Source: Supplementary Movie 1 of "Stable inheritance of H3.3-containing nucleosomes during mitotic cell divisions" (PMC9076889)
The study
The authors tag the histones H3.1 and H3.3 in mouse embryonic stem cells, label the molecules present at one moment with a dye, and follow that old (parental) pool in single living cells over one cell cycle, in wild-type cells and in mutants of replication proteins and histone chaperones.

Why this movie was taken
It is the basic description of H3.1 in wild-type cells. A SNAP tag is fused to the end of H3.1 at its own gene (Hist1h3g). Cells were given the fluorescent SNAP substrate TMR for 30 min, washed, and kept at least 4 h more before filming. Red is TMR on H3.1-SNAP made before the wash; H3.1 made later is not labelled. Single panel, one channel. Spinning-disk confocal; each frame is a maximum projection of a z-series 21 µm deep (3 µm steps). Frames were collected every 20 min in a 16 h session; this file has 37 frames and no printed clock, so its exact span is not certain. Scale bar 10 µm.

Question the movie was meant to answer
What happens to the amount and distribution of old H3.1 in an individual cell as it goes through the cell cycle?

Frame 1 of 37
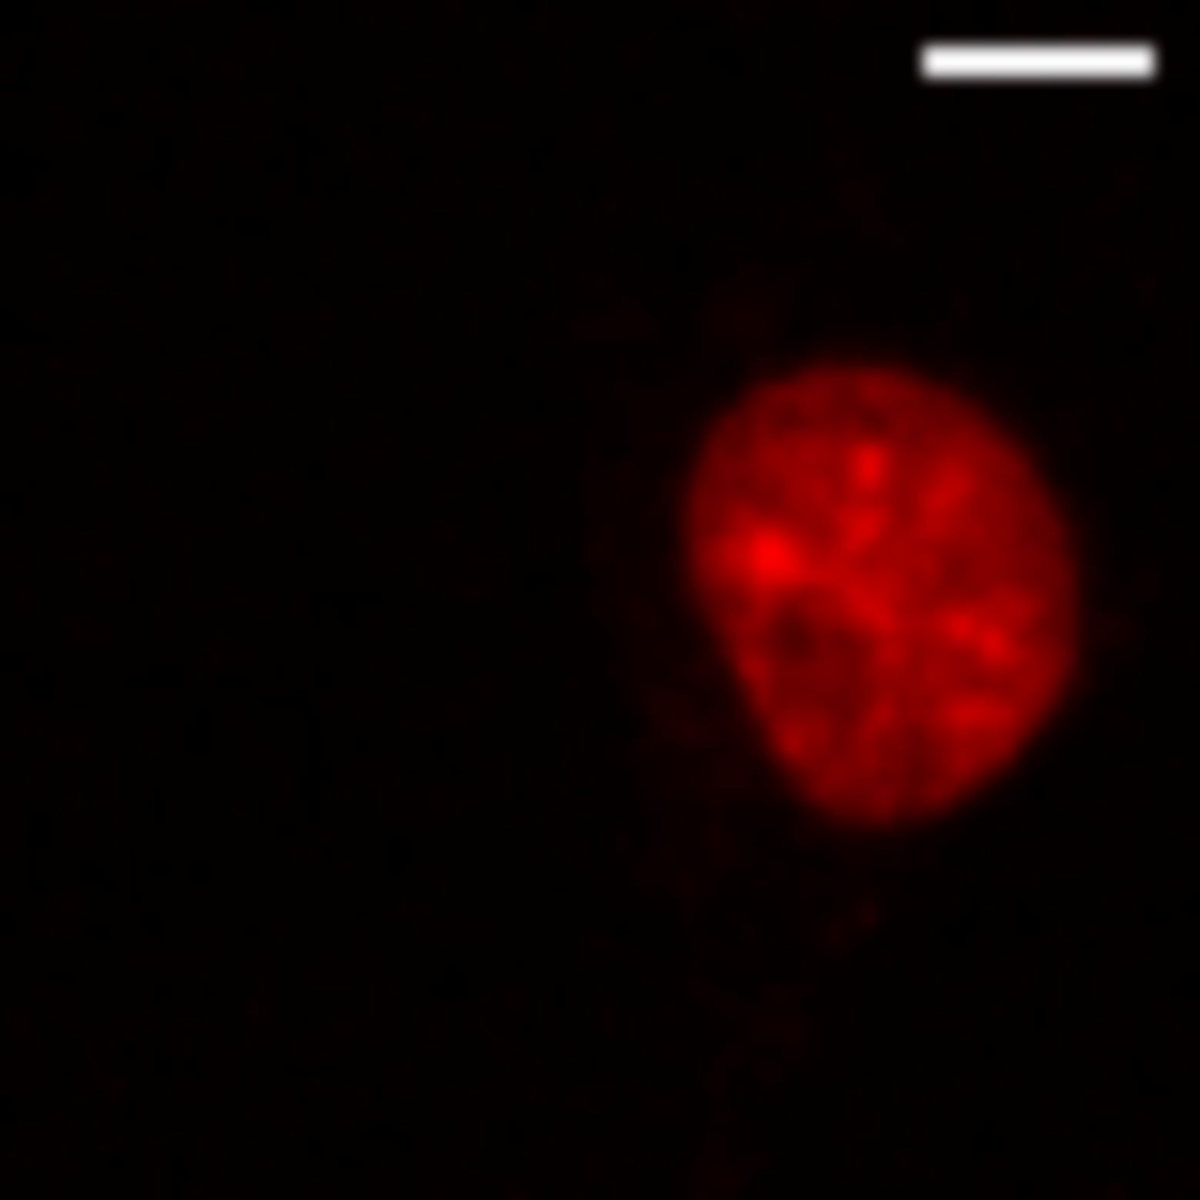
This mouse embryonic stem cell is in interphase, with its old H3.1 built into chromatin throughout one intact, uncondensed nucleus. H3.1 is the replication-coupled H3 variant: in other work, CAF-1 deposits new H3.1–H4 behind replication forks, while parental H3–H4 displaced ahead of the fork is handed to the daughter strands by factors such as MCM2 and the Pol ε subunits POLE3/POLE4. If that recycling is efficient, S phase should dilute old H3.1 per length of DNA without reducing the total per nucleus, and mitosis should then halve it between daughters. TMR marks only H3.1-SNAP made before the wash and cannot be replenished, so falling total signal would mean histone loss, or bleaching.

The labelled pool is almost entirely nuclear, with very little in the cytoplasm, as expected if the hours after the wash let free histone be incorporated or cleared. Within the roughly 16 by 20 µm nucleus, H3.1 is uneven: bright foci are probably chromocentres, the compact pericentromeric heterochromatin of mouse cells, and the dim pockets are probably nucleoli, partly veiled by the projection through depth. No condensed chromosomes are visible, so the cell is not in mitosis; this marker alone cannot separate G1, S and G2.

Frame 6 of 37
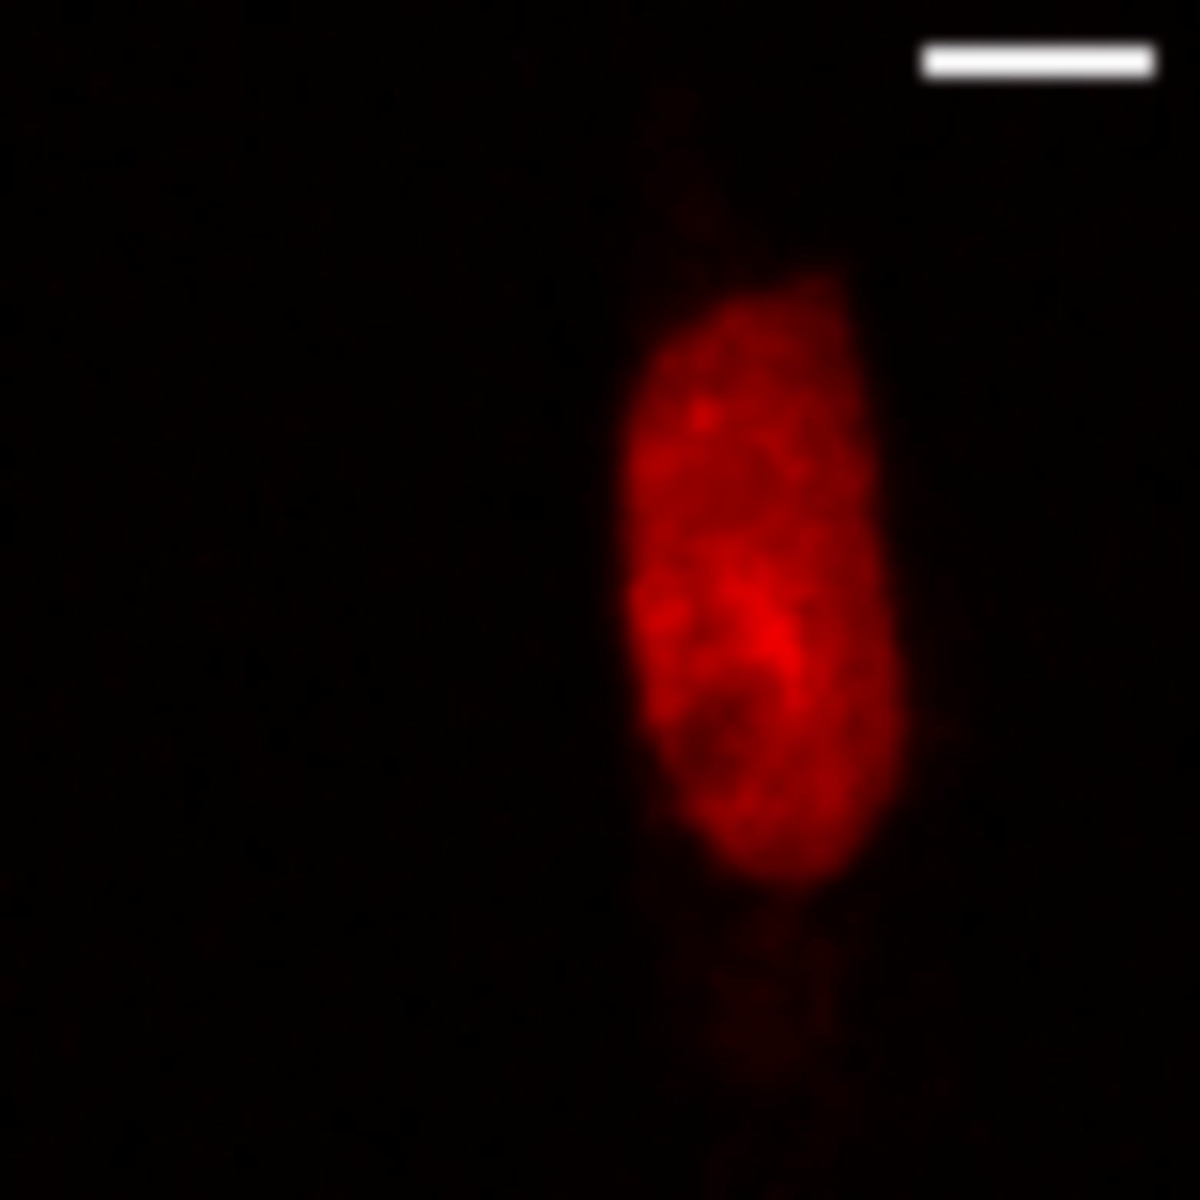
The nucleus is being mechanically reshaped while the cell stays in interphase and keeps its old H3.1. Over about 100 min, if frames are 20 min apart, it goes from a broad oval to about 11 by 26 µm, with most of the narrowing after frame 3 and a pointed corner at one end by frame 6. The faint cytoplasmic signal extends beyond both nuclear ends, so the whole cell is probably elongating, with actin, microtubules or unlabelled neighbours squeezing a nucleus that is soft in ES cells.

TMR stays confined to the nucleus, and neither projected area nor overall brightness falls clearly by eye, so there is no sign of substantial loss of parental H3.1. The dim pocket persists beside bright chromatin, supporting a nucleolus bordered by chromocentres. The foci stand out less, perhaps because deformation rearranged or overlaid them in projection; H3.1 redistribution during replication is possible but cannot be read from this. Chromosomes have not condensed.

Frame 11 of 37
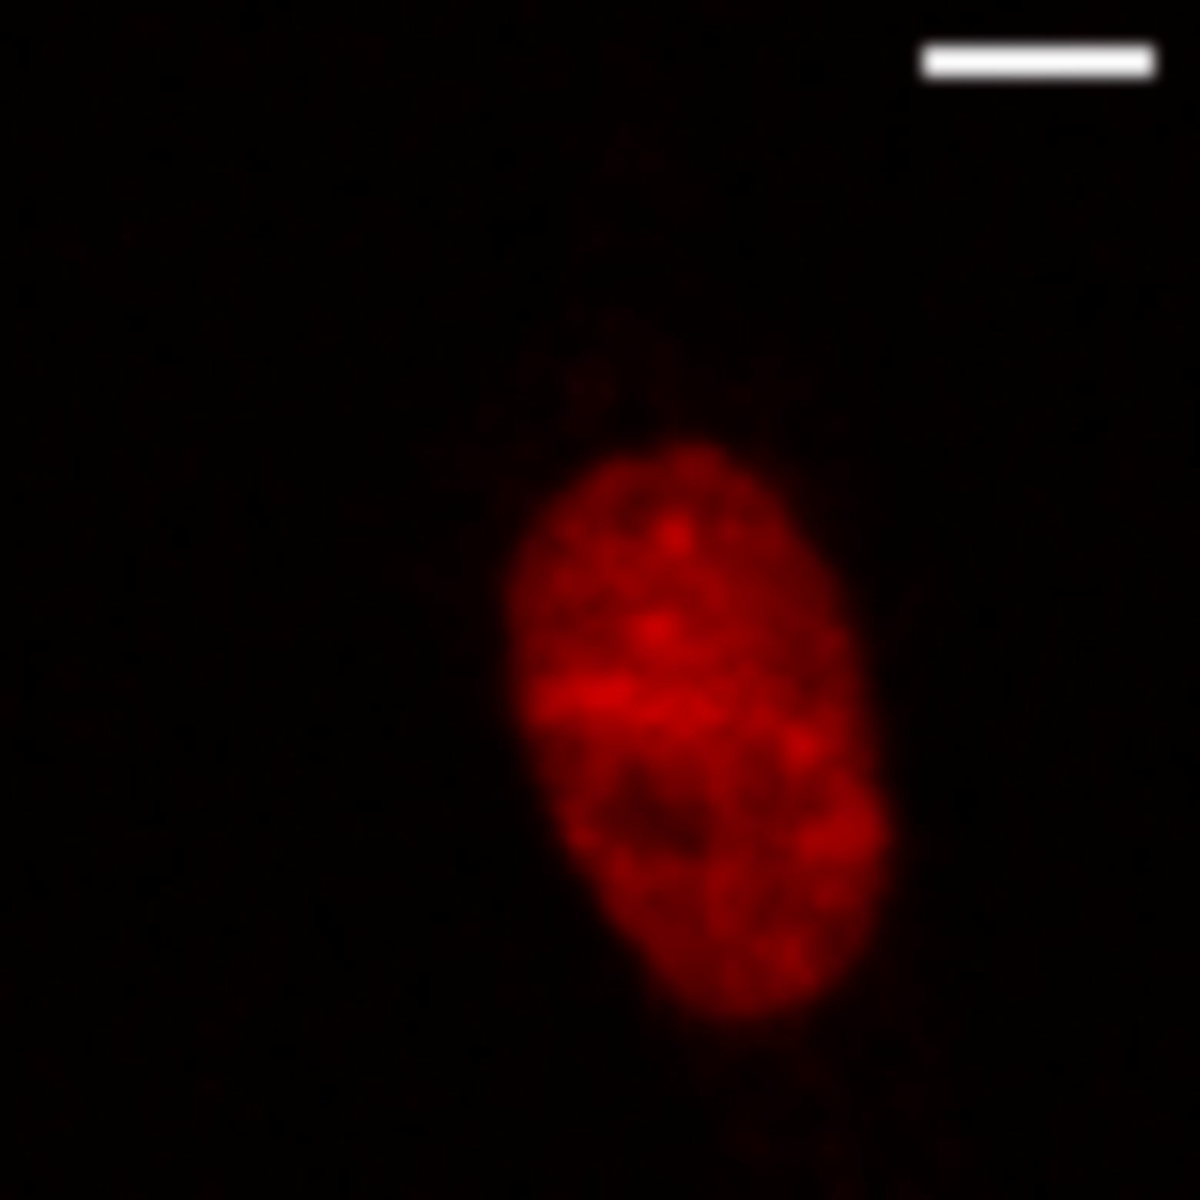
The nucleus enlarges and partly recovers its width while the cell remains in interphase and keeps its old H3.1. The pointed corner is gone one frame later, so that pull was local and brief. The nucleus then stays slender, stretches to nearly 29 µm at frame 9, and widens mainly at the end, to roughly 15 by 26 µm at frame 11, still far more elongated than at the start. Such shape change fits a soft nucleus under fluctuating cytoskeletal forces or pressure from neighbours. It also shifts about 7 µm along the cell's long axis by frame 9, as the nucleus or whole cell moves.

Projected area grows by about a fifth, while TMR per area falls by about 14%. TMR summed over the nucleus changes by only 2–3%, so the same old H3.1 is being spread over a larger nucleus rather than lost. Growth or flattening could enlarge it. The foci stand out again, and bright chromatin still borders the dim, probably nucleolar pocket. This favours deformation and overlap in projection, rather than lasting H3.1 redistribution, as the reason they faded earlier. Replication cannot be excluded, because recycling onto daughter strands could leave this pattern nearly unchanged.

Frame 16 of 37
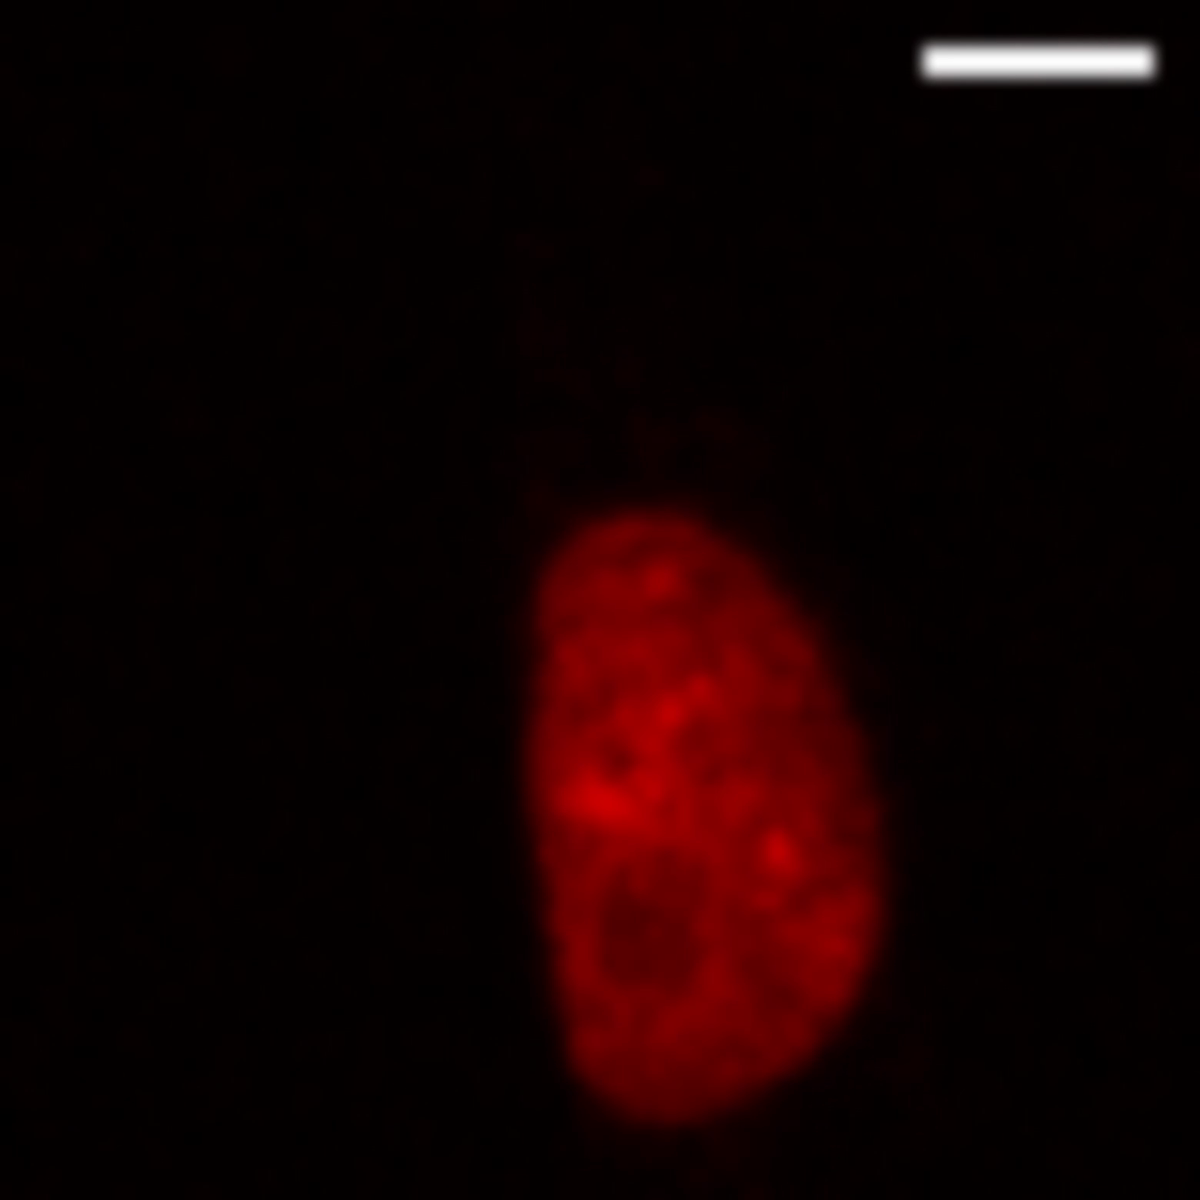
The cell remains in interphase, and its old H3.1 stays with the same chromatin domains for roughly another 100 min. The brightest focus beside the probable nucleolus and another across the nucleus can be followed through most of this interval, fading and sharpening as the nucleus changes shape. This supports retention of parental H3.1 in probable chromocentres, although individual nucleosomes could be evicted and redeposited locally without being resolved.

The nucleus narrows again to about 13 µm, then widens to about 15 by 27 µm in the last frame, so the earlier rounding was one swing in a continuing force balance rather than full recovery. The nucleolar pocket becomes broader and rounder, perhaps through nucleolar remodelling or a change in its orientation. The projected nucleus is now about a quarter larger than at the start of the movie, compatible with growth through S or G2 but also with flattening. TMR per area has fallen by about a sixth, yet TMR summed over the nucleus stays within about 3% across these frames. The labelled H3.1 is therefore diluted over a larger nucleus, with no detectable loss.

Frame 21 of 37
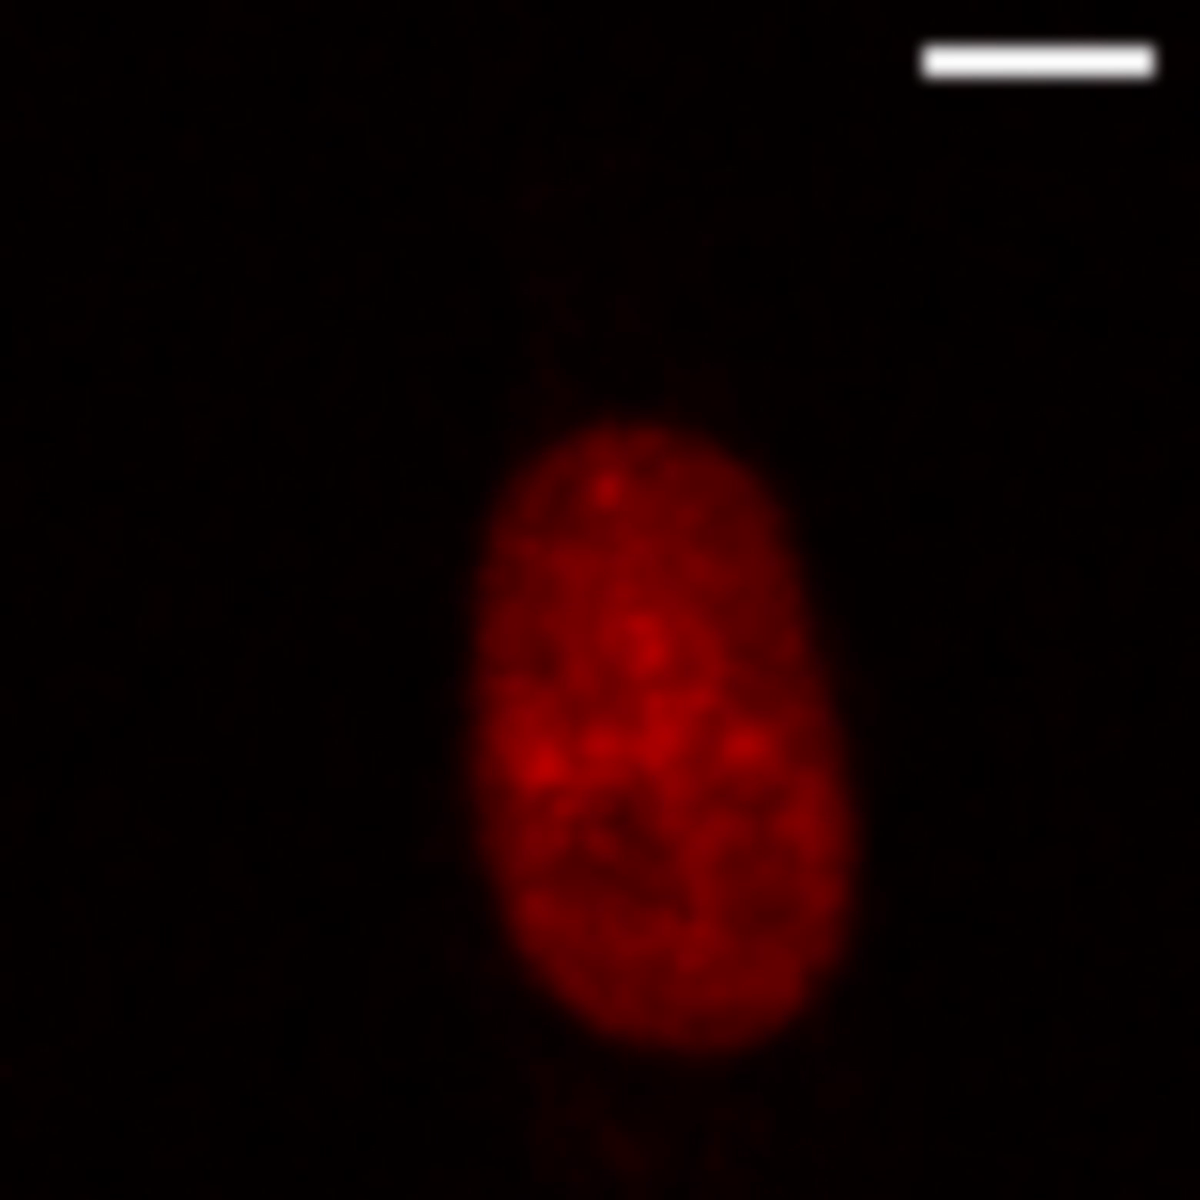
The cell is still in interphase and keeps its old H3.1 in chromatin while the nucleus broadens. After narrowing briefly to about 14 µm in frame 17, it reaches about 16 by 28 µm, a projected area roughly a tenth larger than at frame 16. Growth with DNA synthesis would do this, but so would flattening. TMR per area drops by about a tenth, just as the area rises, and TMR summed over the nucleus stays level, so neither bleaching nor histone loss is needed to explain the dimming.

The main internal change is around the probable nucleolus. Its round, clear pocket blurs from frame 18 and ends irregular, with labelled chromatin across it. The nucleolus may be remodelling, or the turning nucleus may be placing chromatin above or below it. The two foci flanking it persist, though the one on the far side is weaker in the last two frames, so parental H3.1 shows no wholesale dispersal from probable chromocentres. No chromosomes have condensed, and S and G2 remain indistinguishable.

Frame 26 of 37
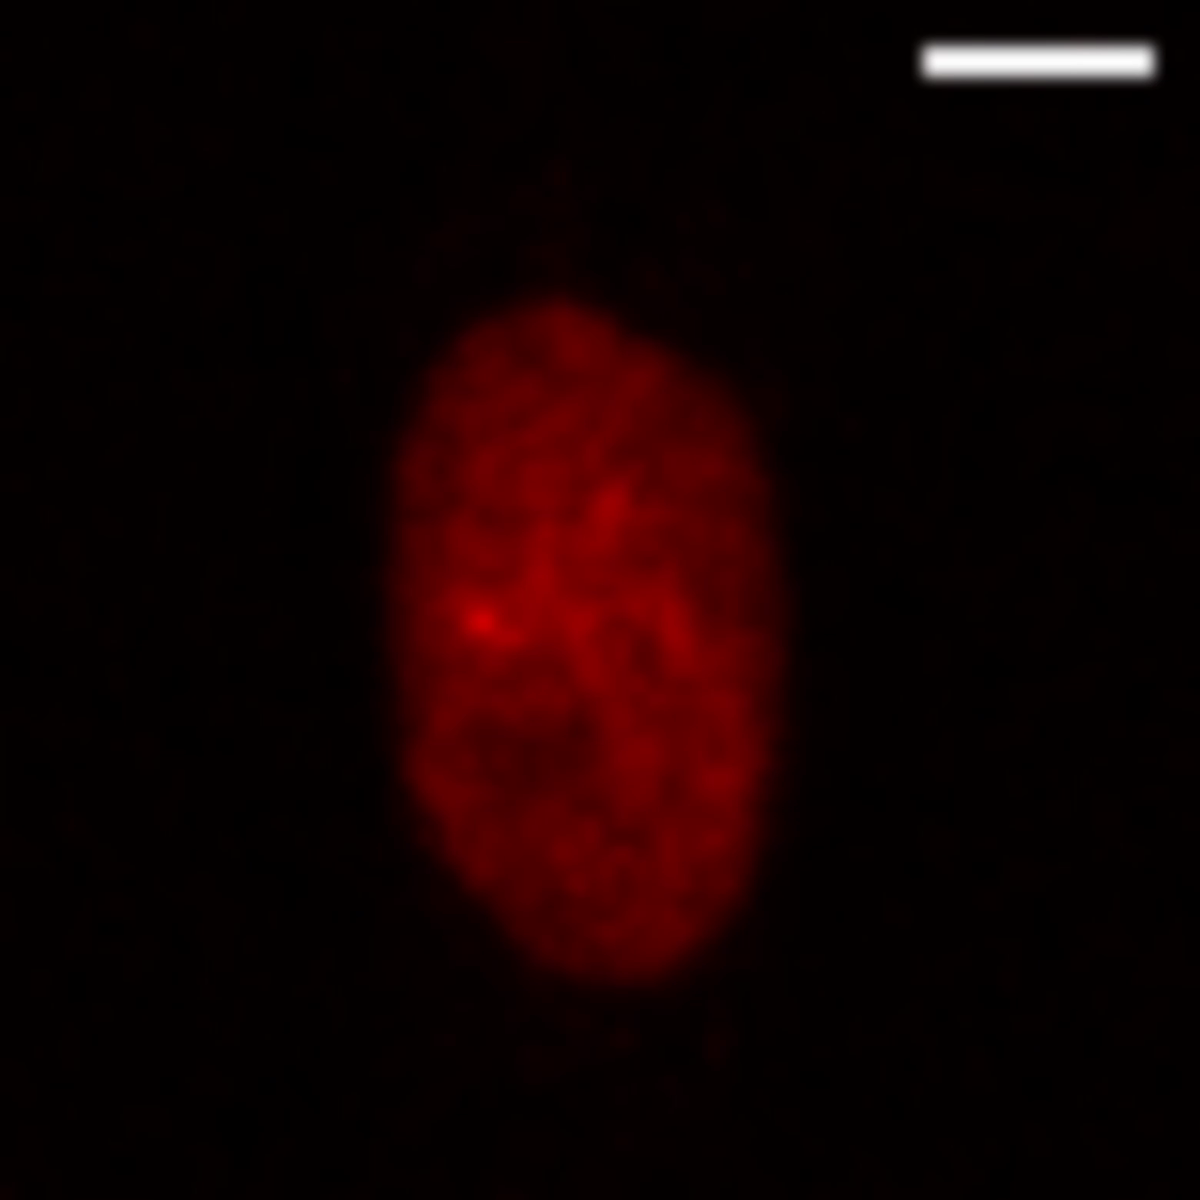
The cell stays in interphase, with its old H3.1 still in chromatin, while the nucleus enlarges by about another tenth in projection. It lengthens from about 28 to 31 µm by frame 24, settles at about 30 µm, and widens slightly to about 17 µm. Much of the added area appears in the one step to frame 24 and is then held, which suits growth through S or G2, but so sudden a step points to some flattening or turning as well. One flank beside the probable nucleolus straightens on and off, so outside forces are probably still shaping it.

The nucleolar pocket clears again by frame 23 and is broad at frame 26, so its blurring in my last note was probably mostly reorientation or overlap. The far-side focus likewise recovered, staying compact through frame 25, then becomes hard to identify, while the nearer one blurs at frame 24 and sharpens again. Such alternation suggests turning or refocusing more than H3.1 leaving chromocentres. TMR per area falls as the area rises and the summed signal stays level, so the old H3.1 is still all there as far as this movie can show. No chromosomes have condensed.

